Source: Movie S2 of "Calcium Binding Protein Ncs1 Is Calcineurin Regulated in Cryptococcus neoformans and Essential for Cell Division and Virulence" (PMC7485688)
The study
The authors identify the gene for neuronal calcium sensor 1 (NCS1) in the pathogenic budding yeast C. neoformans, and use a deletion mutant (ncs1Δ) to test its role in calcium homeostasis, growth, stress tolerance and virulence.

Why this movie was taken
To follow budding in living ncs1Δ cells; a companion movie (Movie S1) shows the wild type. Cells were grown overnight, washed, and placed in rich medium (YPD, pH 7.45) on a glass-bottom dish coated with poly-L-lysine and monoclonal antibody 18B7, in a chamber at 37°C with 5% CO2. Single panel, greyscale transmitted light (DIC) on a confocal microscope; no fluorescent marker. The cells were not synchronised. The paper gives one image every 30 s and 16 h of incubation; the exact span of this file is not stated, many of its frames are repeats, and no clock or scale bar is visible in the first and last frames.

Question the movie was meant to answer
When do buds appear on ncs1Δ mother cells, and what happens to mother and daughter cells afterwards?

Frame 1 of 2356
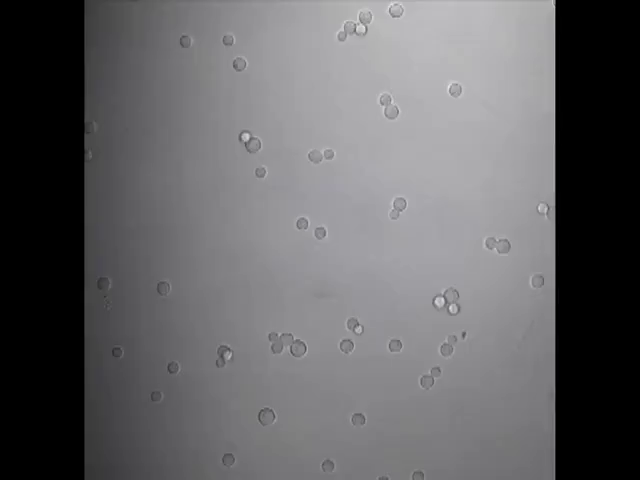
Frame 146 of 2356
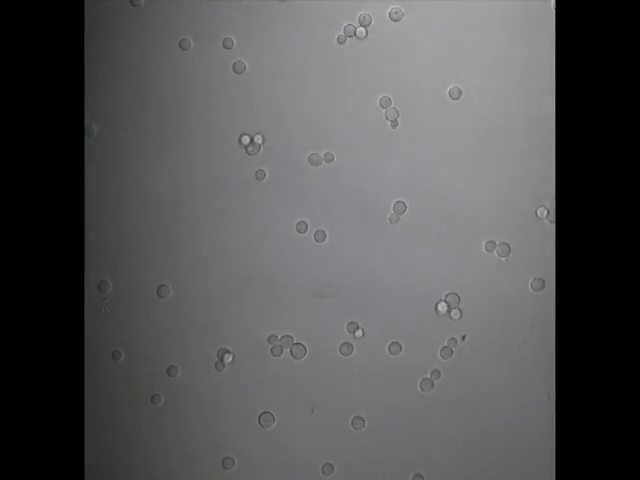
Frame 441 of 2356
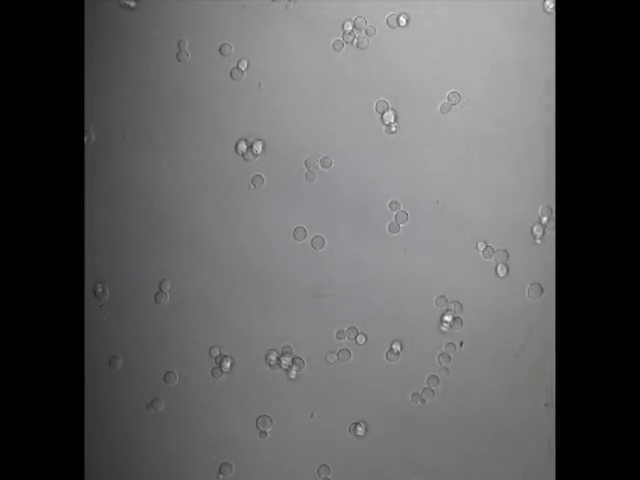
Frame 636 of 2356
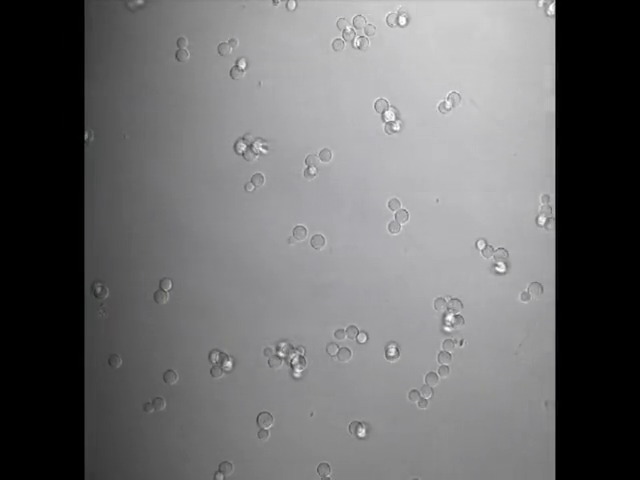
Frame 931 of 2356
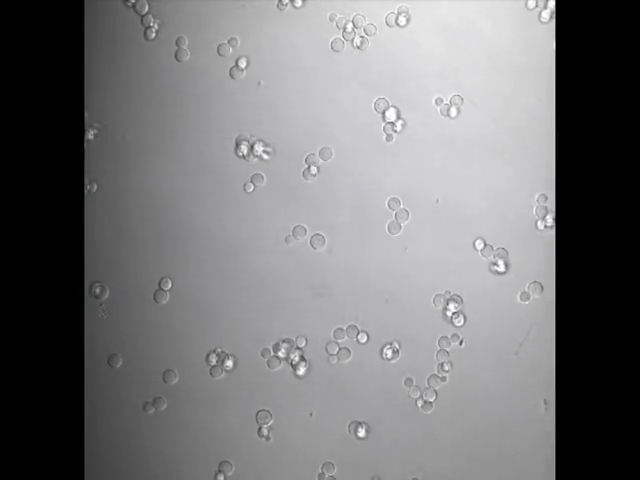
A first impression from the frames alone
First-bud times look split into an early wave and a very late group. Seen: the notes count about 11 of 18 followable singles budded by 441, with late starters at 473-493. The next clear first buds among the followed singles come only at about 1905-1965, although these cells had enlarged meanwhile. Inference: a uniformly slower cycle should give one broad, shifted distribution, whereas a long gap suggests that some cells enter a quiescent or checkpoint-held state after overnight growth. Loss of Ncs1 might raise the probability of that state rather than slow every cycle. The numbers are small and the frame-to-time conversion is unknown.

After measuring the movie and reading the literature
Mutant yeast stall sporadically, not in two waves
In this one movie the first buds of ncs1-mutant yeast do not form two separate waves, but 2 of 20 cells took about ten hours to bud and 4 of 17 mothers made one bud and then showed no second for about nine hours or more.

A cryptococcal cell from an overnight culture must grow and restart its cycle before it buds. The first reader saw ncs1-delta cells doing this in an early wave and a very late group, and proposed that some cells are held rather than all being slowed.

Against the claim: the gap is not empty and two groups are not preferred. Of 20 singles, 16 budded by frame 525, one at about 700 and one (L) at about 1245, whose bud can be watched growing. BIC is 50.2 for one group and 50.5 for two. What stands is 2 of 20 cells, M and H, which enlarge unbudded until about frames 1965 and 1975.

Figure 7B gives the clock, about 3.25 frames per minute in the mutant and 1.9 in wild type. Wild-type mothers then rebud at about 58-100 min, as published. Mutant first buds fall at 50-162, 215, 383 and twice near 605 min. Wild type is also skewed: 35 of 37 at 31-200 min and 2 of 37 never visibly budding. Small cells bud later in both. The mutant is slower overall (median 112 against 59 min, p = 0.023), and a 1.6-fold stretch of wild type fits (KS p = 0.96). The late first-bud fraction does not differ (3/20 against 2/37, p = 0.33).

The claim also needed a test outside the exit from overnight culture, so I followed the same mothers to their second bud. Four of 17 mutant mothers (A, C, I, N) show none for about 540 min or more, and three (J, S, F) take about 290-480 min; none of about 32 clearly visible wild-type mothers exceeded 216 min. This goes against a uniform stretch as the whole story and against a state tied only to overnight growth. It supports occasional stalls on top of a slower cycle.

Seen: timing, growth and these counts, by one scorer, in one field per strain. Untested: cause, cycle stage, viability, and rescue by NCS1. Hidden buds could explain some cases, chiefly C.

The paper times only second buds, and Figure 7C already shows a broad mutant spread with a cluster near 310-350 min. Its plates show normal 48 h growth at 37 C, so stalls cannot be general. Late budding after starvation is known in cln1 mutants. What is left is modest: first-bud times, and mothers that did not rebud in view.

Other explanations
1) Two distinct first-bud groups, one held specifically on leaving overnight culture (about 10%). For: H and M. Against: G, T and L fill the gap; BIC and gap tests do not favour it; stalls also follow a first bud.
2) Slowing and cell size alone, no stalls (about 15%). For: KS fit and size correlation in first buds. Against: second-bud stalls in 7 of 17 mothers, H and M.
3) Dying or damaged cells (about 10%). For: 1 of 2 WT non-budders is vacuolated. Against: H, M and I keep enlarging, and H, M, J, S bud later. No viability dye, so not excluded for A, C, N.
4) Buds hidden above or below focus (about 15% for some second buds, 10% for H and M). C's daughter is out of focus and bright and could mask a bud. Against: P and C show that buds above are visible early, and A, I, N have clear outlines.
5) Frame repeats or uneven playback (<5%). Anchors give 3.02, 3.25, 3.27 frames/min and WT second-bud intervals agree with the paper.
6) Landing cells taken for buds (about 10% for L). L's bud starts as a tip and grows in place.

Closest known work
Nearest: PMC7485688 (source, opened): same strain and movie, delayed and widely spread second buds, slow bud release. Left as new: first-bud times (20 cells vs 37 WT) and mothers that do not rebud in the file (4 of 17).
PMC8510536 (opened, passages): WT stationary cells are mostly unbudded 2C, and cln1-delta cells released from starvation bud late. Same kind of delay; differs in gene, 3-day starvation and population counts.
PMC6687208 (opened, passages): dormancy with long bulk growth latency after starvation and hypoxia in C. neoformans; not ncs1, not single-cell bud timing.
PMC3583459 (opened, word search only): no match for budding.
PMC8754142 (not opened): quiescent and non-quiescent fractions in starved yeast.
The search on fungal Ncs1 and budding gave only the source.

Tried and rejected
The first version leaned on a uniform stretch; the second-bud test, run afterwards, went against that for the second cycle, so the explanation was changed. Global phase correlation for drift was dominated by fixed shading; crops were followed by eye. Automatic radius tracking failed for L and late for H, M, I. WT radii are noisy and used only as ranks. Left out: cell U, w39, initial pairs. For second buds H, L and M were left out (first bud too late); T was not counted as a stall although none was seen, because it lies at the edge; K, O, P and Q were not called as stalls because neighbours or daughters overlap. Only every 4th (mutant) or 3rd (WT) frame was kept. Not possible here: DNA content, cell cycle marker, viability, complemented strain, second observer.

